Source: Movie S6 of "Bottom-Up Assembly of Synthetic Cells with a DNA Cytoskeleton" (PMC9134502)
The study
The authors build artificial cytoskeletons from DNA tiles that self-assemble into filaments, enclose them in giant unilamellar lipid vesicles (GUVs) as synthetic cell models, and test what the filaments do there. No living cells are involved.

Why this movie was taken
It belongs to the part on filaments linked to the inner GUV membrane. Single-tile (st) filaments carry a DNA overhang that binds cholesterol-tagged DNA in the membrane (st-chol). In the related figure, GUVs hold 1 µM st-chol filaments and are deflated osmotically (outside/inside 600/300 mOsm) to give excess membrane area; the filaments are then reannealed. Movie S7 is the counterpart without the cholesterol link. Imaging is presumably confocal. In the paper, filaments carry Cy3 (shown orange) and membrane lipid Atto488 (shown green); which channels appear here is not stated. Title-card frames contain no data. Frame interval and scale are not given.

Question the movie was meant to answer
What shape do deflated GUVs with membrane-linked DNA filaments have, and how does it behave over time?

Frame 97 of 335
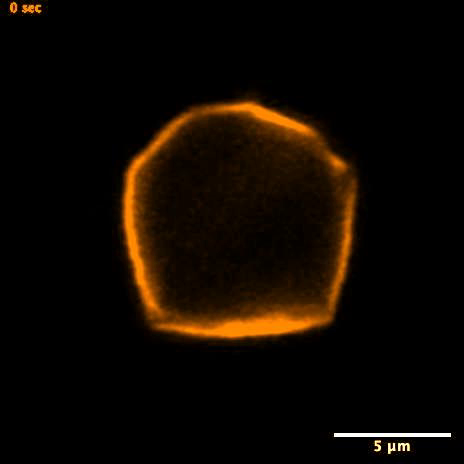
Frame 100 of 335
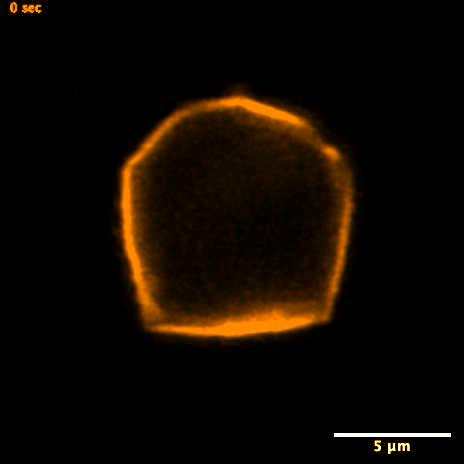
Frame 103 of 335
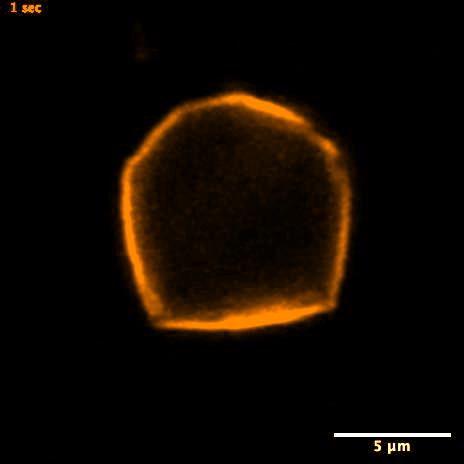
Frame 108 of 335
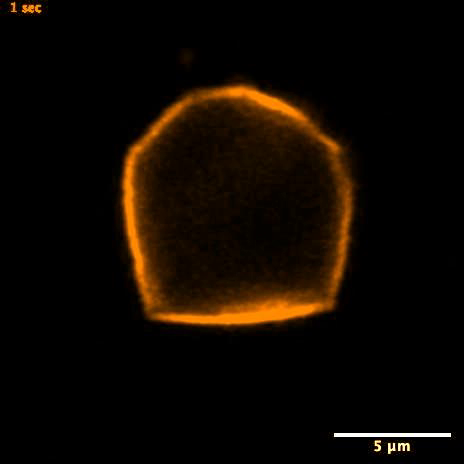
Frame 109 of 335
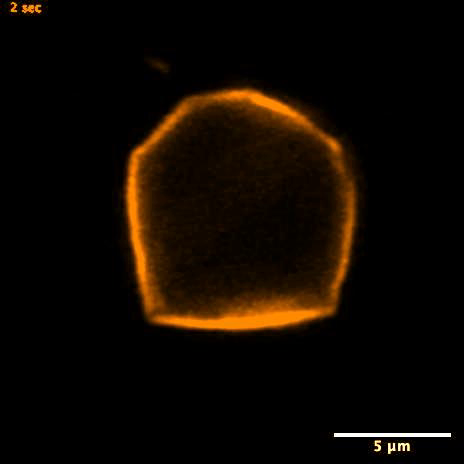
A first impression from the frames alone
One dense, lens-shaped filament plate keeps its length and outward bow, and ends in abrupt corners, giving the coat a polarity. Seen: the base is the strongest stretch of the rim throughout. It is about 7-8 µm long, keeps a gentle outward bow while it rocks, and meets both side walls at abrupt angles, whereas the upper shell softens repeatedly. Established: a fluid bilayer penalises sharp bends, so a stable corner needs an anisotropic coat, a line tension at a patch edge, or an external contact. Inference: the linked filaments may have separated into one condensed, possibly aligned two-dimensional patch and a sparser coat, with the corner angles set at the patch edge much like a contact angle. The background predicts deformation but not a single dominant pole. An unlabelled vesicle or debris pressed against the base would also give a bowed disc with sharp rims, and would change the meaning of the whole shape. Tilted membrane, near-saturated display and dye orientation could inflate the contrast.

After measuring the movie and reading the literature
Vesicle's bright flat base: one corner blunts
In one shrunken lipid bubble lined with DNA filaments, a bright, gently bowed flat side keeps its length for 11 seconds while one of its two corners stays sharp and the other blunts; the published membrane image of what appears to be the same bubble is bright there too, so a separate dense DNA plate is not shown.

The tests that would decide this finding cannot be run: a measured filament/lipid ratio, a z-stack and brightfield. The one I could judge by eye went against it.

A deflated lipid vesicle lined with membrane-linked DNA filaments is filmed for about 11 s. The first reader saw a dense, bowed base plate ending in two abrupt corners, and proposed a condensed patch whose edge sets them.

What is seen, in one vesicle over 60 distinct images: the base chord stays 7.71 ± 0.11 µm and its bow 0.71 ± 0.06 µm. The base is the brightest stretch in 59 of 60 images, yet only 1.1-1.3 times the left wall and 1.6-2.3 times the right one, lower bounds because it is clipped. The corner claim holds for one of two corners. The right turns a steady 44°; the left falls from about 44° to 31°, at every threshold tried and after allowing for fading. Other corners lie away from the base, although the two base corners are the sharpest pair in 78-92% of images.

Against the dense-patch reading, Fig. S25a shows apparently the same vesicle in the channel labelled lipid, and the base is brightest and thickest there too. Filament signal in that channel is possible. Small green protrusions below the base suggest attached membrane, and the left corner rounds there as well.

Controls are few. Linked filaments without deflation make patchy coats on round vesicles (S5; Fig. S24). The deflated, unlinked vesicle in S7 keeps changing shape. The corner measure there has a median of 13° but reaches 50°, so one sharp angle is not by itself a filament signature; I raised the fluctuation rival for this. Of three other deflated linked vesicles in Fig. 3g, two carry one bright patch, one beside a small attached vesicle.

I judge a faceting coat, with tilt or added membrane exaggerating the base, most likely (0.60). Condensed patch 0.13, unlabelled neighbour 0.12, fluctuation 0.10, dye orientation or clipping alone 0.05. All of these causes are untested.

The paper already shows this vesicle and reports straight segments and a static shape. Septin-coated vesicles with facets and sharp angles are the nearest known case that I opened. What is left as new is small: one dominant face of constant length, with one lasting and one blunting corner, in a single vesicle. A two-channel, unclipped z-stack with brightfield would settle it.

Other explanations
1. Condensed or aligned filament patch whose edge sets both corners (first reader), 0.13. For: chord and bow stable; base brightest in 59 of 60 images and clipped; the two base corners usually the sharpest; bright patches in 2 of 3 other Fig. 3g vesicles. Against: lipid-labelled panel bright there too; 1 of 2 corners blunts while the plate stays; other corners away from it; patchy coats on undeflated vesicles leave them round.

2. Unlabelled neighbour or surface pressing on the base, 0.12. For: bowed face with sharp rims; green protrusions beneath. Against: the face bows outward and rocks; nothing fluorescent below at 8x gain. No brightfield, so not excluded.

3. Dye orientation and clipping only, 0.05. For: horizontal stretches look brighter in S25a; base clipped. Against: vertical left wall is nearly as bright as the base and right wall much dimmer; S7 lipid two-fold component about 3% (settings may differ). Cannot make corners.

4. Slow fluctuation of a floppy vesicle, 0.10 (raised after the S7 corner test). For: sharp angles occur in some S7 images; 11 s is short; one corner does relax. Against: chord constant to 1.4% and right corner steady; the S7 vesicle keeps changing shape.

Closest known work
Nearest: PMC6345803 (opened by passages), septins on giant vesicles. Same: filament-coated, non-tense vesicles 'appeared facetted, and displayed sharp angles'. Differs: protein, added outside, homogeneous coat.

PMC9134502 (source; opened). Same vesicle, straight segments, stable non-round shape. Differs: no face-by-face or corner analysis.

PMC12095062 (opened by passages), RNA origami nanotubes. Same: internal nucleic-acid cortex, deformation (circularity about 0.8). Differs: deformation along the cytoskeleton axis, attributed to polymerisation.

PMC5824810 (opened by passages), DNA origami on deflated vesicles. Differs: outside; the straight design gave no significant change.

PMC10415745 (review, opened by passages): no dense plate in the passages read.

Abstract only: PMC4709067, PMC11043355, PMC12376574.

Left as new: only that, in one vesicle, the dominant face keeps its length while one corner stays sharp and the other blunts.

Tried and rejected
- Splices or still image: rejected.
- Left-corner blunting as a threshold or fading artefact: rejected; present at 3 fixed and 2 fading-scaled thresholds.
- Labelled neighbour below: none at 8x gain.
- Sharp angles as unique to linked filaments: not supported; S7 maximum 50° (72° at equal perimeter fraction), masks unchecked.
- Lipid photoselection in S7: about 3%, clipping caveat.
- Cy3 orientation baseline in S5: unusable, CV above 1.
- Box just inside the base: overlaps the rim, not used.
- Failed scripts: a check, and the last parts of; redone in 25 and 39 except S5.
- Numerical filament/lipid ratio: impossible.

